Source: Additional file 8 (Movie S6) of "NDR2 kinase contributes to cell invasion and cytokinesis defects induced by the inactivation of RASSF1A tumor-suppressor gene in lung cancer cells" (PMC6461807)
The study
The authors silence RASSF1A with siRNA in cultured human bronchial epithelial cells (HBEC-3) and test the effects on migration, invasion and cell division, and whether NDR1/2, GEF-H1, RhoB and YAP are involved.

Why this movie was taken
It is one of several live recordings of siRASSF1A-transfected HBEC-3 cells used to follow individual cells through division; a separate movie shows control (siNeg) cells. Single panel, greyscale, apparently transmitted light with relief-like shading (the contrast method is not stated); no fluorescent marker is described. Cells were kept at 37 °C in 5% CO2 and imaged through a ×20 or ×60 objective (which one is not stated for this file). Images were taken every 2 min, with cells scored from when they rounded up; whether every image is kept in this file is not stated. No clock or scale bar is visible in the first and last frames.

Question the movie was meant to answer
How does a rounded RASSF1A-depleted cell behave over time, and does it go through division?

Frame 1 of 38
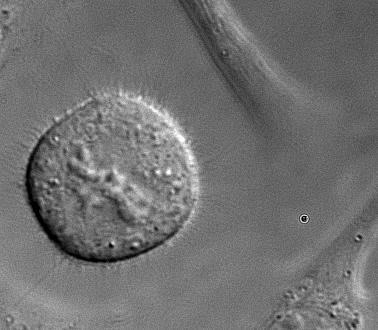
This bronchial epithelial cell, depleted of RASSF1A, has entered mitosis and is gathering its chromosomes near the spindle equator, while its neighbours stay flat and spread, as interphase cells do. It has rounded into a near-sphere, which in other cells depends on loosened adhesions, a contractile actomyosin cortex and osmotic pressure. The fine hairs along its edge are probably retraction fibres still tethering it to the substrate, perhaps with microvilli among them.

No nuclear outline remains. Instead, an uneven ridge of condensed chromatin crosses the cell centre, with granular cytoplasm and vesicles on either side. The ridge is bent and lumpy, with possible projections to one flank, so I read it as late prometaphase or an imperfect metaphase plate; a tilted plate could look similar. The spindle itself is not resolved, but its poles probably lie on either side of the ridge.

Normally, attachment of all kinetochores silences the spindle checkpoint, chromatids separate, and a RhoA-driven actomyosin ring cleaves the cell. In other work, RASSF1A binds and stabilises microtubules, and it restrains GEF-H1, a microtubule-associated Rho activator. Its loss could therefore disturb alignment, anaphase timing or cytokinesis. The test is whether this cell segregates its chromosomes and divides; one frame cannot tell delay from normal progress.

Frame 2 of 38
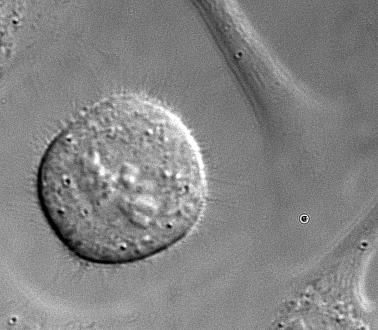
The cell is still in mitosis, and its chromosomes have not settled into a compact plate. The continuous bent ridge now appears as separate clumps: a string toward one end, a lump standing off to one flank near the middle, and two roughly parallel bars toward the other end. This favours prometaphase, or a poorly aligned metaphase, in which microtubules and motors are still moving chromosomes. In other cells, even a few unattached kinetochores can keep the spindle checkpoint active and block anaphase.

The paired bars could suggest early chromatid separation, but two complete sets are not moving apart, and the cell has neither elongated nor furrowed. A different focal plane, suggested by the sharper vesicles, may account for some of the apparent break-up.

The cortex stays rounded and the fine fibres persist, so mitotic rounding is being maintained. Misalignment would fit weakened microtubule control after RASSF1A loss, but normal congression can also look like this.

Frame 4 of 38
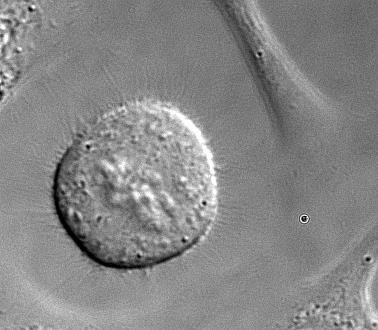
The cell remains in prometaphase or an unsettled metaphase: its chromosomes keep shifting about the spindle equator without forming a tight plate. The chromatin first drew into a narrower, bent ridge, then appeared again as a broad, lumpy band with several short bars, some off its main line. Because the chromosomes kept the same overall axis, the equator is probably established, and kinetochore microtubules and motors are likely still moving individual chromosomes within it. Spindle rocking or a change of focal plane could produce part of this alternation.

The paired bars noted earlier did not move apart into two sets, which weakens the idea of early anaphase. Smoother, vesicle-poor cytoplasm flanks the band, as expected where a spindle excludes organelles, though its poles remain unresolved.

The cell stays round, fringed by fibres and unfurrowed. That fits a checkpoint still restraining anaphase, but this interval is too short to show a delay caused by RASSF1A loss.

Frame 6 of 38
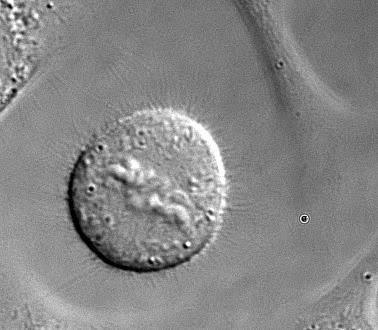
The cell is still trying to build a metaphase plate: its chromosomes stay along the same equator but keep regrouping instead of packing together. They first appeared as two masses with a gap between them, one at each end of the band. They then formed a narrower, sinuous ridge, with a short loop standing off the flank that faces one presumed pole. The two masses lay end to end along the equator and the gap did not widen, so this was not anaphase, in which sets move apart toward opposite poles.

Kinetochore microtubules are probably still pulling and correcting attachments, although focus or plate tilt could account for part of the gap. The smooth, vesicle-poor zones on both sides of the ridge are clearer now, which supports a bipolar spindle excluding organelles.

The round, unfurrowed cortex and persistent fibres fit continued checkpoint restraint. Repeated loosening of the plate would fit poor microtubule control after RASSF1A loss, but does not prove it.

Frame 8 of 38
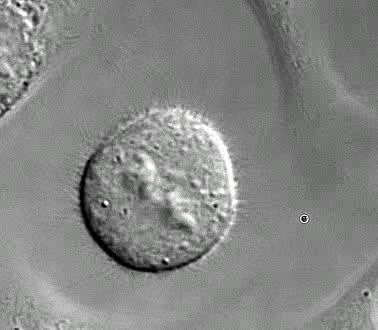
The cell is still in prometaphase or an unsettled metaphase, and its chromosomes are regrouping along a band whose axis now seems to have turned modestly. A turn of the whole spindle could produce this; in other cells, cortical dynein pulling on astral microtubules can rotate it. Chromosomes shifting at the ends of the band, or a tilting plate, could look similar, so the earlier impression of a fixed equator needs loosening.

The loop on one flank first became a short separate bar, then could no longer be told apart from the smoother, S-shaped ridge. It may have congressed into the band, but a focus change, which also brought out texture near the cell's upper edge, could have hidden it. A faint mass now lies on the opposite flank, so alignment still looks incomplete.

No two sets are separating toward the poles, and the fibre-fringed cortex remains unfurrowed. The cell therefore shows no sign of anaphase, consistent with continued checkpoint restraint.

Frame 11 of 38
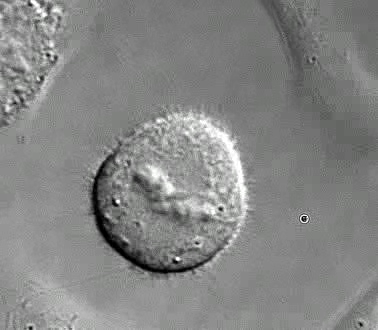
The cell briefly gathered its chromosomes into its most plate-like arrangement so far, then lost that straightness without entering anaphase. The kinked, looped ridge first drew into one nearly straight, continuous band. The band then bent near its middle: one half stayed compact, while the other thinned and swung toward the neighbouring cortex. Kinetochore microtubules are probably still moving chromosomes unevenly along the equator, although tilting of a curved plate could look similar.

The straight band lay back near the axis it held at frame 6, so the turn at frame 8 was a temporary rocking or regrouping, not a lasting rotation of the spindle. The smooth zone on the upper flank has become clearer as vesicles became confined to the periphery, fitting a bipolar spindle that excludes organelles.

The cell's outline has drawn in steadily and is now about 9% smaller in diameter than in the first frame, so it was probably still completing mitotic rounding, though a focus change could contribute. The halves of the band lie end to end, not as sets facing opposite poles, and the round cortex has no furrow. Checkpoint restraint remains likely. Failure to hold a plate would fit RASSF1A loss, but needs comparison with control cells.

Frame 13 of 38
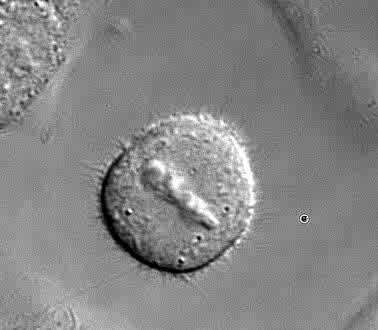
The cell has now gathered its chromosomes into its best metaphase plate so far. The half-band that had swung toward the cortex first came back into line as a ragged, partly broken row, with short bars reaching off one flank. The chromosomes then appeared as one continuous, nearly straight ridge. Balanced pulling by kinetochore microtubules from both poles, with chromokinesins pushing on the arms, would produce this tightening. The neighbours and fibres also changed in sharpness, so a shift in focus probably adds to the crispness.

Alignment still looks incomplete at one end, where a rounded knob sits on the plate; it could be late-congressing chromosomes or a tilted part of the plate. Smooth, vesicle-poor zones on both flanks support a bipolar spindle.

The earlier loss of the plate was therefore temporary, which weakens it as evidence of a RASSF1A-specific defect. No chromatid sets have separated and no furrow has formed, so the cell has still not entered anaphase.

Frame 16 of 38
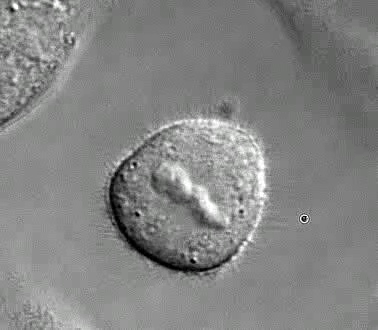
The cell is still held before anaphase. It could not keep its straight plate: the chromosomes broke into a kinked, ragged row, then regrouped as a thicker band of two lobes joined at a narrow waist. The lobes still lie end to end along the equator, and no lengthwise gap divides the band, so sister chromatids have not visibly separated. Kinetochore microtubules are probably still shifting chromosomes within the plate. Tilting of the plate would also broaden it, and softer fibres suggest some focus change.

The cortex has changed too. It has lost its near-circular outline and flattened beside the plate's thicker end, leaving the cell slightly longer along the presumed spindle axis. Uneven cortical tension or pulling by the remaining retraction fibres could cause this. Excess Rho activity through unrestrained GEF-H1 is another possibility, but this movie cannot test it. The flattening lies near one end of the equator, but it is one-sided and shows no inward fold, so I would not call it a cleavage furrow.

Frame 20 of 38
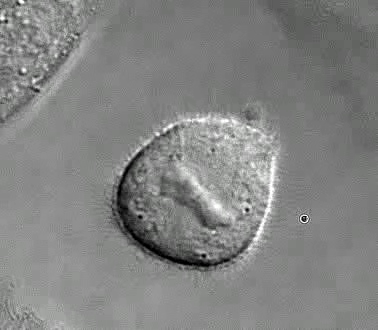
The cell is still held in a metaphase-like state, but this time it has kept its plate. The chromosomes stayed one thick, two-lobed band whose axis barely changed, and the waist between the lobes filled in only by the last image. Kinetochore microtubules are probably pulling in closer balance than when the plate kept breaking up. The band has blurred and broadened at one end, so some chromosomes may still be off the equator, or the plate may be tilted there. No gap opens along its length, so sister chromatids have not visibly separated.

The cortex changed more. The cell was progressively drawn into a teardrop, with a corner roughly opposite one face of the plate, near a presumed spindle pole, and a straightened edge beside it. Locally weaker cortical tension or pull from a remaining adhesion is probable; excess Rho activity after RASSF1A loss remains untested. Anaphase elongation is unlikely, because the chromosomes have not parted, the opposite pole stays rounded and no furrow flanks the plate.

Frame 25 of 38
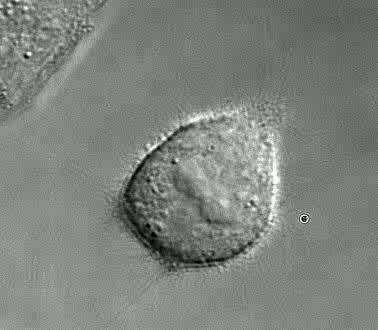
The cell is still held before anaphase, with its chromosomes on much the same axis, while its cortex is losing the smooth curve of mitotic rounding. The single corner near one presumed pole persisted and broadened. The opposite side of the cell then flattened gradually between two new bends, one on either side of the other presumed pole, and faint fibres reach from one of these along the substrate. Tension between the cortex and remaining adhesions, or a partial fall in cortical stiffness, would probably produce this polygonal outline. The chromosomes lost about a third of their contrast while vesicle texture near the cortex stayed unchanged, and fibres became clearer at the end, so a lower focal plane may exaggerate the angularity.

The waist between the two chromosome lobes has returned, so its filling at frame 20 was not lasting. The lobes still lie end to end, with no polar separation, furrow or nuclear outline. This fits continued checkpoint restraint, not anaphase or mitotic exit. If every 2-min image was kept, the cell has spent about 48 min like this, which makes delay more plausible but still needs control cells.

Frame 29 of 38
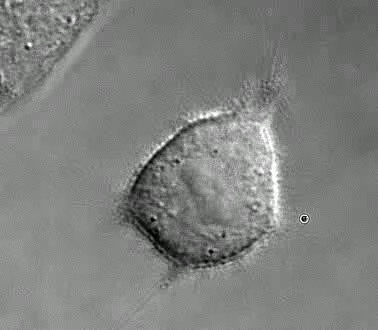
The cell is becoming more angular without dividing, and its body is not visibly respreading. The corner near one presumed pole acquired a dense, fibre-rich protrusion reaching along the substrate. Of the two bends on the opposite side, one drew out into a narrow tail and the other sharpened into a tuft of fibres, with a straight edge between them; a slight angle also appeared near one end of the chromosome band. The cell body covered no more area than before, which argues against general spreading. Old adhesions pulling on a cortex of reduced tension would probably produce these points, with local protrusion possible at the largest. In other cells, newly bound integrins cannot engage actomyosin during mitosis, which prevents spreading (PMC10104879). A focal plane moving toward the substrate probably also reveals fibres that were already there.

The chromosomes stayed in one central mass, which gradually broadened and lost its crisp edges as the waist softened. They may be decondensing as cyclin B–CDK1 activity falls, but plate tilt or defocus could look similar, and no nuclear outline is visible.

With no separated sets or furrow, mitotic slippage, meaning exit without segregation, joins prolonged mitosis as a possibility. A reforming nucleus would support slippage; late anaphase would refute it.

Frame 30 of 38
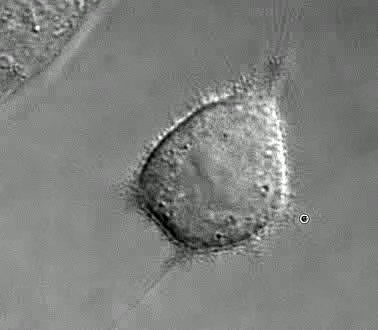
The cell still has a recognisable chromosome mass on much the same axis, but whether it is condensed can no longer be judged well. The kinked line across the cell centre matches the flank of the mass seen at frame 29, and the other flank has become hard to trace. The chromatin has continued its gradual loss of contrast without recovering. Image compression has broken the cell centre into smooth blocks, which can sharpen that line artificially and hide small gaps or stray chromosomes.

The cell and its neighbour shifted together by nearly the same amount, so this is movement of the field, not migration. The cell's polygonal shape has barely changed: fibres still run along the substrate from its main corners, while the tufted corner is slightly softer. Adhesions are probably still pulling on the cortex. With no separated sets, furrow or nuclear outline, prolonged mitosis and slippage both remain possible, and this step favours neither.

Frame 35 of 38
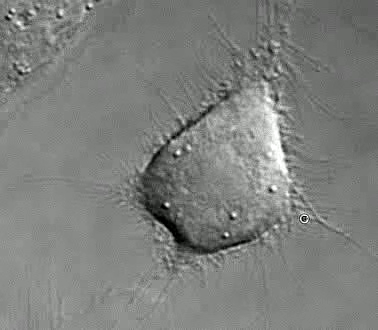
The cell shows tension on more substrate anchors and still has not divided. A fourth corner sharpened near one end of the chromosome band and gained a long fibre, while fibres from the tufted corner lengthened. The edge between the two corners flanking one presumed pole bowed inward, as a contractile cortex does when slung between fixed adhesions. This inward bow faces that pole, not the equator, so it is unlikely to be a cleavage furrow.

The kinked chromosome flank could be followed briefly, then faded into a smooth, vesicle-poor centre. Vesicles reversed contrast in this cell and its neighbour as fibres sharpened, so the focus has shifted, probably toward the substrate. The fading therefore cannot establish decondensation, and some apparent fibre growth may be newly focused retraction fibres.

The cell body still covers about the same area, so the new points look more like a weakly rounded cell held by fixed anchors than like active respreading. Without separated chromosomes or a nuclear outline, slippage and prolonged mitosis with weakened rounding both remain possible.

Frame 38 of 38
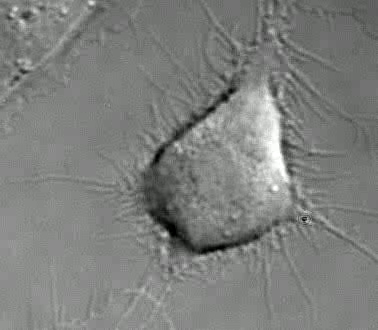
The cell ends the movie undivided, its body still slung between substrate anchors. Its outline kept much the same polygonal shape and area, although the fibre-rich corner narrowed into a neck and the corner carrying the long single fibre sharpened, as tension along fixed adhesions would produce.

Long, branched fibres, already emerging at frame 35, became sharper and more numerous together with the neighbour's flat edge, while vesicles lost definition. A focal plane moving further toward the substrate explains this better than new growth. The fibres are probably retraction fibres marking the cell's earlier spread area. No broad lamella advances between them, so weakened rounding pulled on by old adhesions fits at least as well as active respreading.

The focus hides the chromosomes, and no nuclear outline or furrow is visible. If every image was kept, about 74 min passed without division. This fits prolonged mitosis, but slippage or later division remains possible, and linking it to RASSF1A loss requires control cells.

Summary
Mitosis couples two systems: microtubules align chromosomes while the spindle checkpoint delays anaphase, and a contractile cortex keeps the cell round. Times assume that every 2-min image was kept.

The RASSF1A-depleted cell was already rounded at 0 min (frame 1), with a bent, uneven chromosome ridge. Over about 20 min its outline drew in by about 9% in diameter, and its chromosomes regrouped along a rocking equator, approaching a plate by 18 min (frame 10) and forming a better one by 24 min (frame 13). This broke up into a kinked row, then became a two-lobed band at 30 min (frame 16) that stayed on nearly the same axis. Microtubules were probably still correcting attachments, although focus and plate tilt contributed to these changes.

From about 30 min the cortex flattened, then became polygonal, with fibre-bearing corners clear by 56 min (frame 29). The cell body did not grow in area, so this was not general respreading. Chromosome contrast fell gradually from about 38 min onward and never recovered, as focus probably moved toward the substrate. At 74 min (frame 38) the cell was undivided and angular, held among fibres that were probably retraction fibres.

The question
The movie answers this partly. The cell does not divide while filmed: no separating chromatid sets are seen while the chromosomes can be followed, and no cleavage furrow forms between frames 1 and 38. Frames 1–16 show repeated chromosome regrouping. Frames 16–38 show progressive loss of roundness, with the chromosome mass last traceable between frames 30 and 35.

The paper's control movie shows what is missing: a siNeg cell parts its plate lengthwise into two sets, furrows and gives two flat daughters. It carries no clock, so it gives no normal duration. In another cultured cell line, anaphase followed alignment by about 22 min (PMC6395754); here about 36 min passed between the best plate (frame 13) and frame 31, with no separation seen. This is consistent with prolonged mitosis. The movie does not show rounding onset or the cell's final fate, and the last focal plane hides the chromosomes, so later division, slippage or death remains possible. One cell cannot attribute this to RASSF1A loss.

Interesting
1. The cortex lost roundness while chromosomes still formed a clear band (frames 16–26). Mitotic rounding may fail before mitotic exit. I am fairly sure of the shape change, but not of its cause. Imaging histone, cyclin B1 and myosin II together would separate early exit from weak cortical tension.

2. The largest corner lay near one presumed spindle pole, while two corners flanked the opposite pole (frames 25–29). In other cells, edge retraction during rounding and its retraction fibres are linked to spindle orientation (PMC4910015), so old adhesions may have guided this one. My confidence is low, because the poles were unresolved. Micropatterned adhesion or laser-cut fibres, with labelled centrosomes, would test it.

3. The band repeatedly showed a kink or waist between two lobes (frames 11, 16 and 25). This could mean unstable attachments, an extra spindle pole or simply a tilted plate. My confidence in abnormal geometry is low. Three-dimensional imaging of histone, tubulin and centrin, alongside control and RASSF1A-rescued cells, would distinguish these.

